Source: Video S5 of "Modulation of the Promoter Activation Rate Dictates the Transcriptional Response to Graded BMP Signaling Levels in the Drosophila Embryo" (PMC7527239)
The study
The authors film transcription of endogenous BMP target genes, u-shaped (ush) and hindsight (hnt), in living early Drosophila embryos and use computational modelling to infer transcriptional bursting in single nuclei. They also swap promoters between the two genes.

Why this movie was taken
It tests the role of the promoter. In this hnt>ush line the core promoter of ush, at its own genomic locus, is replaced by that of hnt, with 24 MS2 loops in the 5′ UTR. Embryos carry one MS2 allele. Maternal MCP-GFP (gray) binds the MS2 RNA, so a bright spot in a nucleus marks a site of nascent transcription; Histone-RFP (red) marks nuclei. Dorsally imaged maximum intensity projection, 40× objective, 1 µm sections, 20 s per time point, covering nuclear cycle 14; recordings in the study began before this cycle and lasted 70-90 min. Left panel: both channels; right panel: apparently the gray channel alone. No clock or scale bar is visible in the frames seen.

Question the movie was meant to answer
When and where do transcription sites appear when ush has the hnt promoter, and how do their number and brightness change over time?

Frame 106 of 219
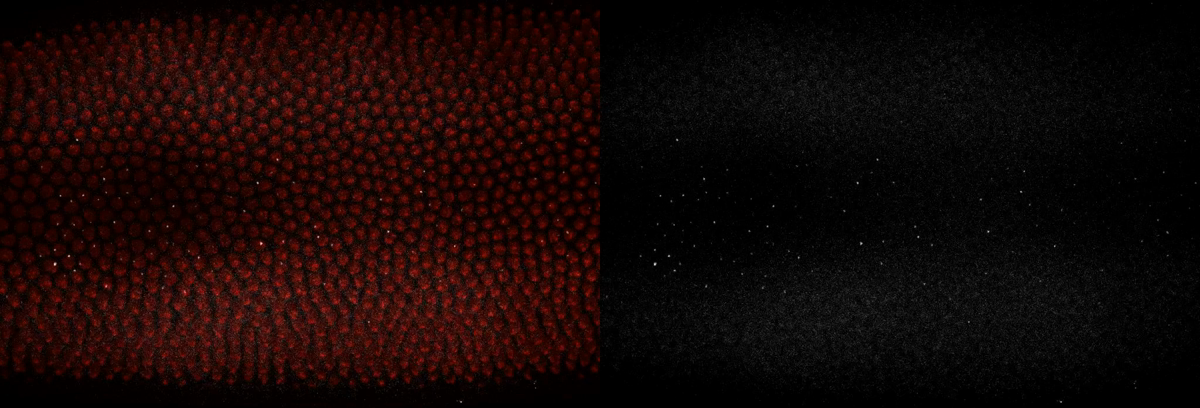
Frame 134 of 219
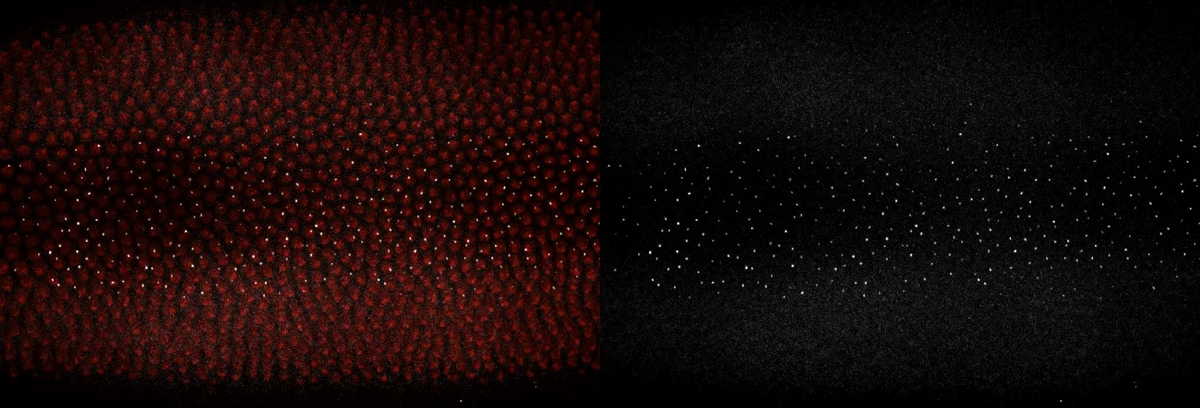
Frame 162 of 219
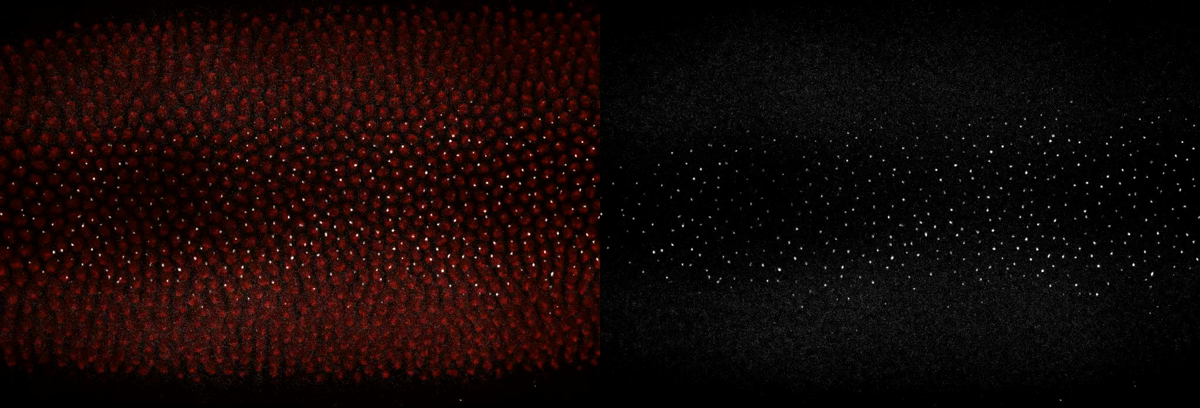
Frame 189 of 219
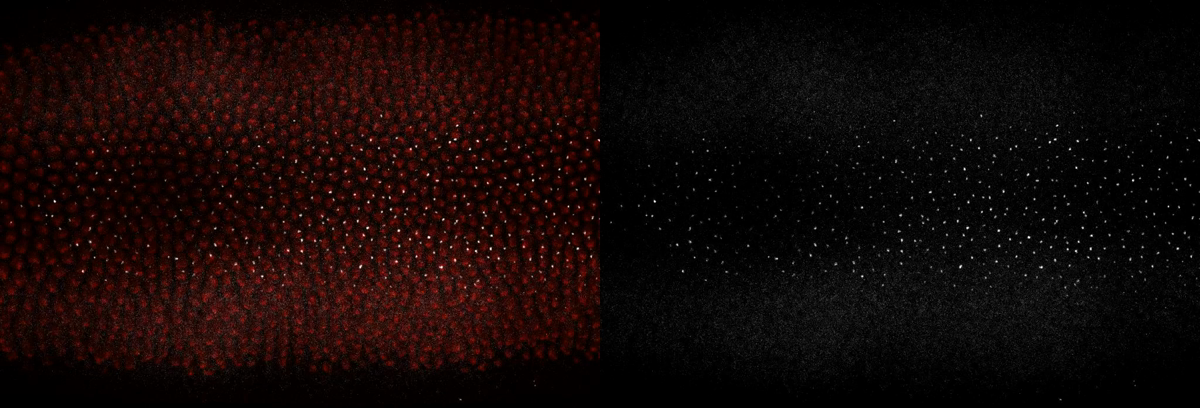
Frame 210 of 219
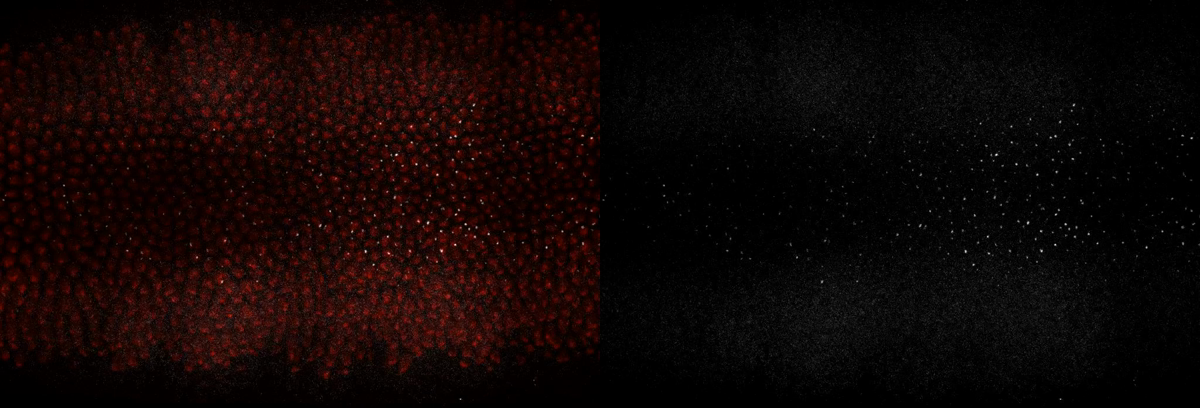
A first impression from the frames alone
The end of the band that starts ush first also stops first, so the active period moves along the body axis. Seen: the first MCP-GFP sites are densest at one end (frames 94-113), the other end catches up by about frame 134, and the early end then thins and weakens from about frame 162-189 while the other end stays dense to about frame 200. Histone-RFP in the early end's nuclei is nearly constant to about frame 189. Known: BMP input is mainly dorsoventral, so a dorsoventral gradient alone does not predict this. Inference: a body-axis regulator or local timer may shift the window in which the hnt promoter at the ush locus can fire, or local BMP may rise and fall earlier there. Active duration may be more uniform than onset time.

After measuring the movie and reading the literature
Head end of ush band fades first
In one fly embryo, the head-side part of the ush stripe fades several minutes before the middle, but the far end fades early too, the early start is weak, and the pair of events does not clearly repeat in two other embryos.

The claim was that the end of the ush band that lights first also goes dark first, so that the active period travels along the embryo. Replicates of this genotype, z-stacks and phospho-Mad were not available, so depth cannot be fully excluded and cause is untested.

In the single hnt>ush embryo I tracked about 1,000 nuclei per frame; 282 active nuclei lay in the dorsal core. The anterior fade is visible: near frame 205, 23% of 45 nuclei in an anterior bin were active, against 60-68% of 103 in the middle and posterior-middle. But the posterior end also fell early, to 41% of 50. The middle lasts longest, which is not a travelling window. The early-fading part straddles what is probably the cephalic furrow, so head and trunk are mixed.

The early start is weak. One anterior bin leads by about 3 minutes, but the nuclear trend is marginal (rho 0.11, p=0.06), is absent near the midline (rho 0.04), and vanishes in nuclei with stable brightness (119 against 118). Duration is not more uniform than onset.

The anterior surface is dim. The fade survives when nuclei with falling histone or MCP background are removed (n=121, rho 0.27) and when histone is matched (n=112, rho 0.46). It shrinks to partial r 0.12 with all covariates, which themselves vary with position. The last mitosis finishes within two frames across the field, so local age is not the cause.

Neither of two other tracked embryos clearly repeats the pair of events. In wild-type ush the anterior starts 13-20 frames early while all bins half-fall within frames 154-159. Against that reading, wild-type anterior nuclei peak earlier and show a slight earlier per-nucleus fade (rho 0.13, p=0.03). With ectopic anterior Dpp the front fades later, but the trunk alone shows no trend and the front brightens during imaging. Separate control of start and stop is therefore an inference, and any role for BMP or the hnt promoter is untested.

The paper plots mean rise and fall for three hnt>ush embryos (Figs 6, S6) and onset against AP position for one wild-type embryo, calling modulation small (Fig. S1E). I found no plot of decline against AP there or in the papers opened; one relevant paper could not be opened.

Verdict: a probable early anterior fade in one embryo, not a demonstrated travelling window.

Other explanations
1. Depth or top-of-stack clipping, about 35%. For: the anterior midline is dim (MCP background 2-4 against about 8) and partly outside the projection at first; full covariates remove most of the trend; MCP background falls at x 75-150. Against: histone there is nearly constant (34 to 40, 34 to 32, 36 to 41) and the fade survives filtering and histone matching. S4, dim in front too, fades later in front, but its brightness rises, so this is weak evidence.
2. Head against trunk. The probable cephalic furrow is near x=157, inside the early-fading x 75-225. Trunk-only trend remains but weaker (rho 0.18, p=0.01). Likely part of the effect.
3. Mitotic or local clock offset, about 3%. At most 2 frames in the main movie. In S1 the anterior leads by 2-4 frames against a 13-20 frame onset lead. One S4 column gave a failed measurement (frame 2).
4. Tissue movement at gastrulation, about 5% before frame 190, more after. Fractions are per tracked nucleus, but cleft nuclei are lost and up to 70% of mid-band nuclei were still active at the end of their track.
5. MCP depletion or bleaching, about 4%. Background flat in 7 of 8 bins.
6. Fixed-duration timer, about 7%. Against: durations vary and S1 starts differ without matching half-falls. For: modest onset-decline coupling in S1 and S4.

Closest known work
Nearest opened paper: PMC7527239 (source). Same embryos and gene; reports onset nearly flat along AP and plots mean decline. Left as new: decline compared along AP, in one hnt>ush, one wild-type and one st2-dpp embryo only. PMC11381920 (opened, passages): BMP input in nc14 is transient away from the midline; DV axis, end-on, no AP comparison. PMC4933369 (opened, passages): ush needs Zen and is disrupted in kek1 mutants; fixed, no timing. PMC7982776 (opened, passages): protocol warns that sites must not be cut off by the stack and that flattening of the embryo complicates wide domains, relevant to the depth rival. PMC11701513 (opened, passages): live Race transcription in anterior dorsal nuclei, no AP offset. PMC3347688 could not be opened; likely most relevant on combined patterning inputs. PMC10065802 seen as search abstract only.

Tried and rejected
Raw column counts replaced by nuclear tracking because tissue moves. Last-active frame dropped as main measure because of censoring; half-fall used. Mitotic wave tested and rejected as cause. Brightness tested by filtering and histone matching; full covariates collinear with position but reported as counting against. S6 has too few sites above noise; S3 not tracked. Literature: six searches, open papers only.

